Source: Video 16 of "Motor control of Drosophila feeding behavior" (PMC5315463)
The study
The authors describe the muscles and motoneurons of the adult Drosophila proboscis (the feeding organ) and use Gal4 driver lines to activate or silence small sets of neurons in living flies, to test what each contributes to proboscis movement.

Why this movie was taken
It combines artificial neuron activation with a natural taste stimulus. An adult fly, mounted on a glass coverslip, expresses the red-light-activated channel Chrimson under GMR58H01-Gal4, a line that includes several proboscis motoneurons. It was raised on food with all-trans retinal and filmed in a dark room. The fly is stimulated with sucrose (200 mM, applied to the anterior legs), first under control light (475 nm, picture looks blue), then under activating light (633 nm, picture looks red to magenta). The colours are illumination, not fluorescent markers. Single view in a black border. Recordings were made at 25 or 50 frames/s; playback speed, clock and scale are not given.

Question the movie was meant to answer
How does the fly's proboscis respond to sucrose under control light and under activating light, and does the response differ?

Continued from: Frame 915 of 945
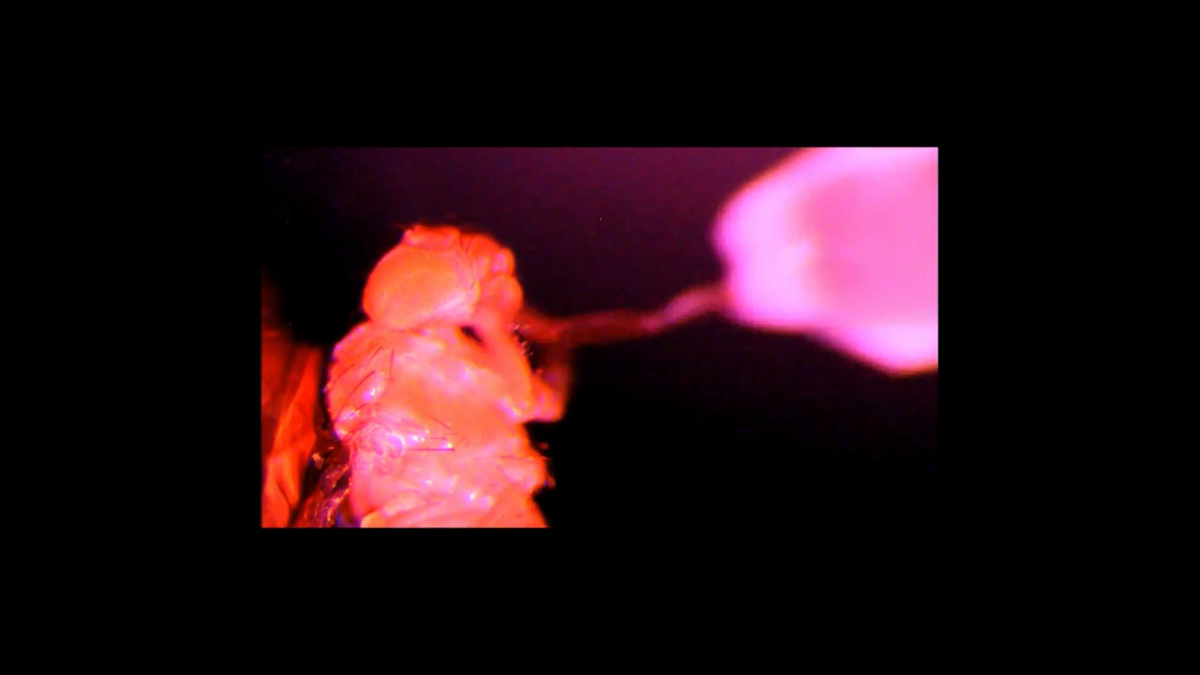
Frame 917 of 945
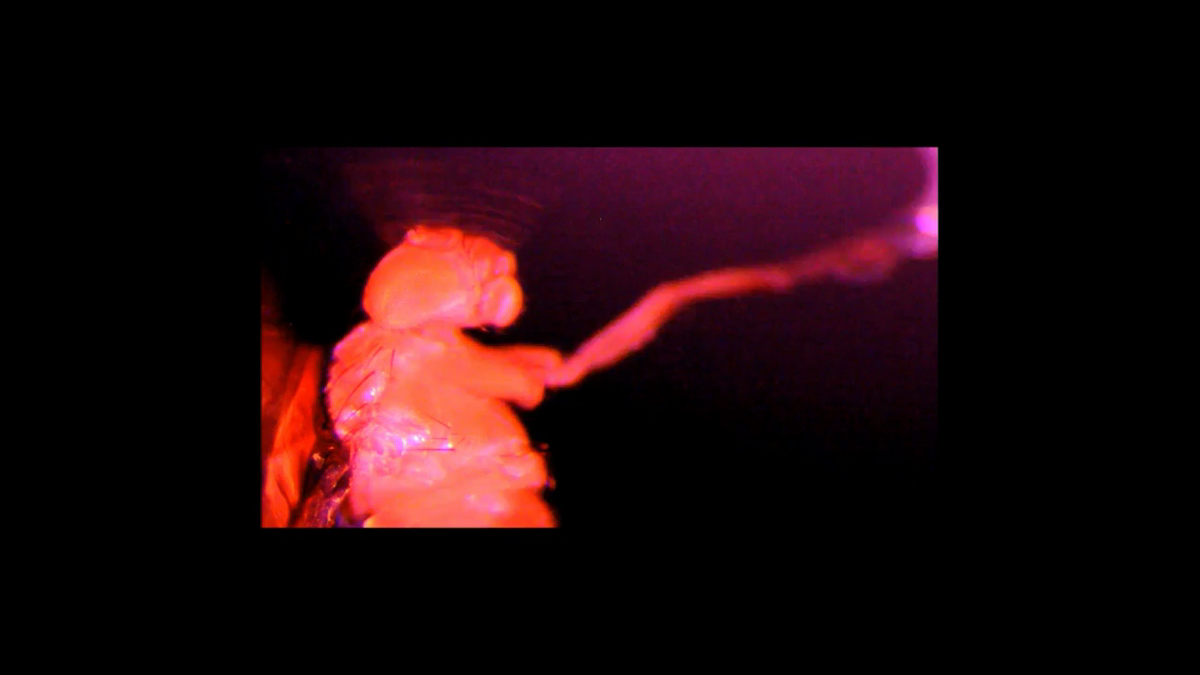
The fly still has at least one foreleg attached to the withdrawing applicator, which probably pulls it out almost to full reach while the proboscis stays folded. Within a frame or two this leg goes from bunched beneath the face to a long femur and tibia slanting away from the thorax, bent only slightly at the knee, with its dim outer end running to the retreating tip. Because the leg unfolds together with the applicator, this looks more like passive stretching of a clinging leg than a motor command, although active extension could contribute. Faint streaked arcs above the head are probably another leg whipping past too fast to resolve, perhaps the other foreleg after losing its hold.

The limb's course suggests that the strand I called wet fibres was at least partly the tarsus itself, so it is weaker evidence about wetting, but close tarsal contact remains likely.

With the face uncovered, the mouthpart lobe is again rounded and seated below the antennae under 633 nm light, with no rostrum swing or haustellum unfolding. The foreleg therefore was not hiding a full extension, which still fits Chrimson-driven motoneurons opposing the reflex.

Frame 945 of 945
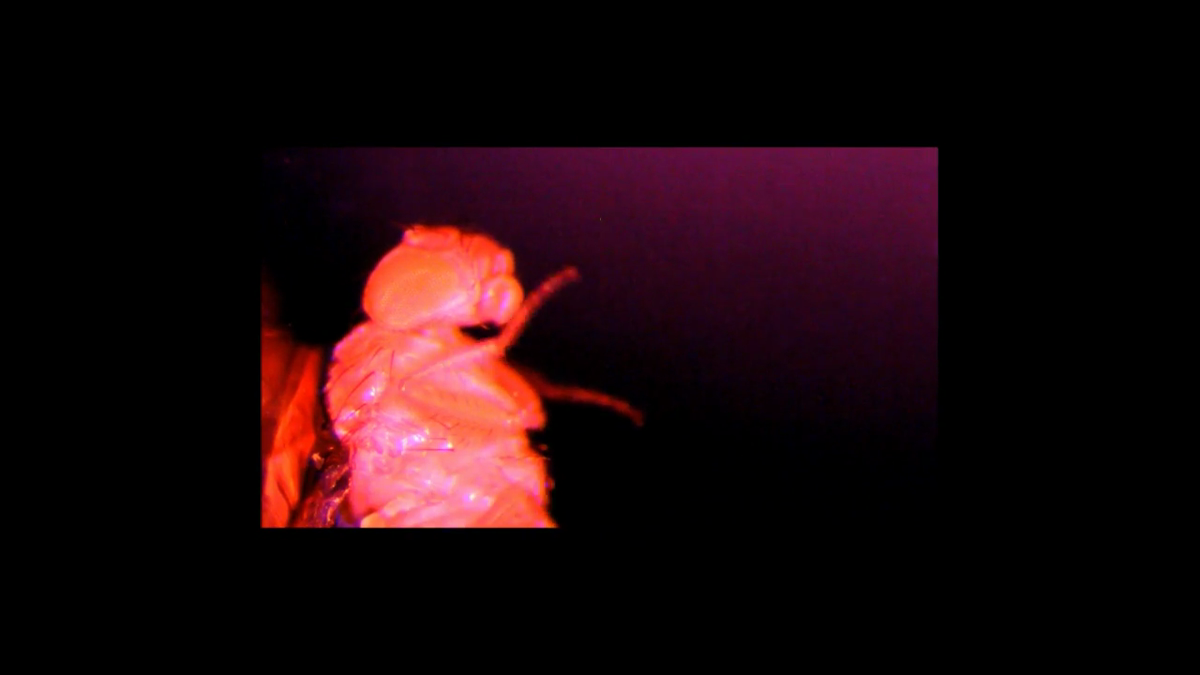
The fly ends the movie with its forelegs free and its proboscis still folded under 633 nm light. Once the tarsal grip is lost, both forelegs recoil and swing, one tarsus blurred by speed. They then settle into the flexed, tarsi-forward posture, with the near tarsus still making small movements beside the face. A more posterior leg, probably the middle one, briefly stretches far out and is gone a few frames later, so leg motor circuits remain vigorous. A bright oval object beside the hind legs comes and goes with no mouthpart response.

In the control recording extension began 6–8 frames after the applicator had left. Here more than 25 frames pass after withdrawal while the rounded lobe and its central hollow stay put, so no delayed extension is visible. Sucrose thus evoked full extension under control light but none under activating light. Chrimson-driven motoneurons probably override the reflex by holding joints folded. The movie alone cannot identify the muscle or exclude reduced sugar responsiveness, since sucrose is not retested after the light goes off.

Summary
Sugar-sensing neurons in foreleg taste bristles excite the subesophageal zone, whose motoneurons swing out the rostrum, unfold the haustellum and move the labella; opposing muscles fold the proboscis again. Times are frame numbers, because playback speed is unknown.

Under control light, the struggling fly showed no visible extension before sucrose (93–203). A foreleg probably touched the applicator (about 231–241); extension began just after it was withdrawn (249), was full by 257 and had largely reversed by 311. The proboscis then stayed folded while the legs kept moving (to 455).

A probable cut at 457 began a calmer recording, perhaps of the same fly, in which both forelegs twitched together every 12–18 frames (457–589). Activating light came on by 591, when Chrimson should have depolarized the GMR58H01 neurons. By about 601 the mouthparts had become a rounded lobe with a central hollow, probably opened labella. Sucrose was offered repeatedly (719–917), and the forelegs reached for and clung to the applicator, but neither rostrum nor haustellum visibly extended. The proboscis remained folded at 945, after the tarsi had come free.

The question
The responses differ: sucrose evoked full proboscis extension under control light (249–311), but no visible extension under activating light (719–945), despite very likely tarsal contact at 739, 775 and 821–917. The lobe at the mouthparts kept its place and general form whenever it was uncovered.

The movie answers partly. The difference in outcome is clear, but its cause is not. Activated motoneurons probably hold joints against the reflex. However, there is one control extension, a probable cut, no sucrose retest after activation, and no sign of wetting. Reduced sugar responsiveness, or an effect of other neurons in the line, could look the same. The active muscles cannot be identified.

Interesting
1. The mouthpart lobe gained a lasting rim and central hollow within about ten frames of activating light (591–601, still present at 945), after the illumination had become steady. Chrimson probably opens the labella on a folded proboscis: in Video 14 of the same study, warming TrpA1-expressing GMR58H01 neurons does so reversibly. High confidence in the shape change, moderate in labellar opening, low in which motoneuron. Test with a front view under constant infrared imaging, retinal-free controls and activation of single motoneuron types.

2. The forelegs reached for and clung to the applicator without proboscis extension (739, 821–917). Taste or touch may still engage leg circuits while proboscis output is overridden, arguing against general paralysis. Confidence is high for the dissociation, low for a taste cause. Compare water with sucrose, and record sugar-neuron and central activity during activation.

3. Under control light, extension began only 6–8 frames after the applicator left and stayed out for some 40 frames (249–299). Residual sugar or persistent central drive could sustain it. High confidence in the order; the explanation is a guess. Rinse the tarsi immediately after contact, or replace sugar with brief optogenetic activation of sugar neurons, and time extension and retraction.

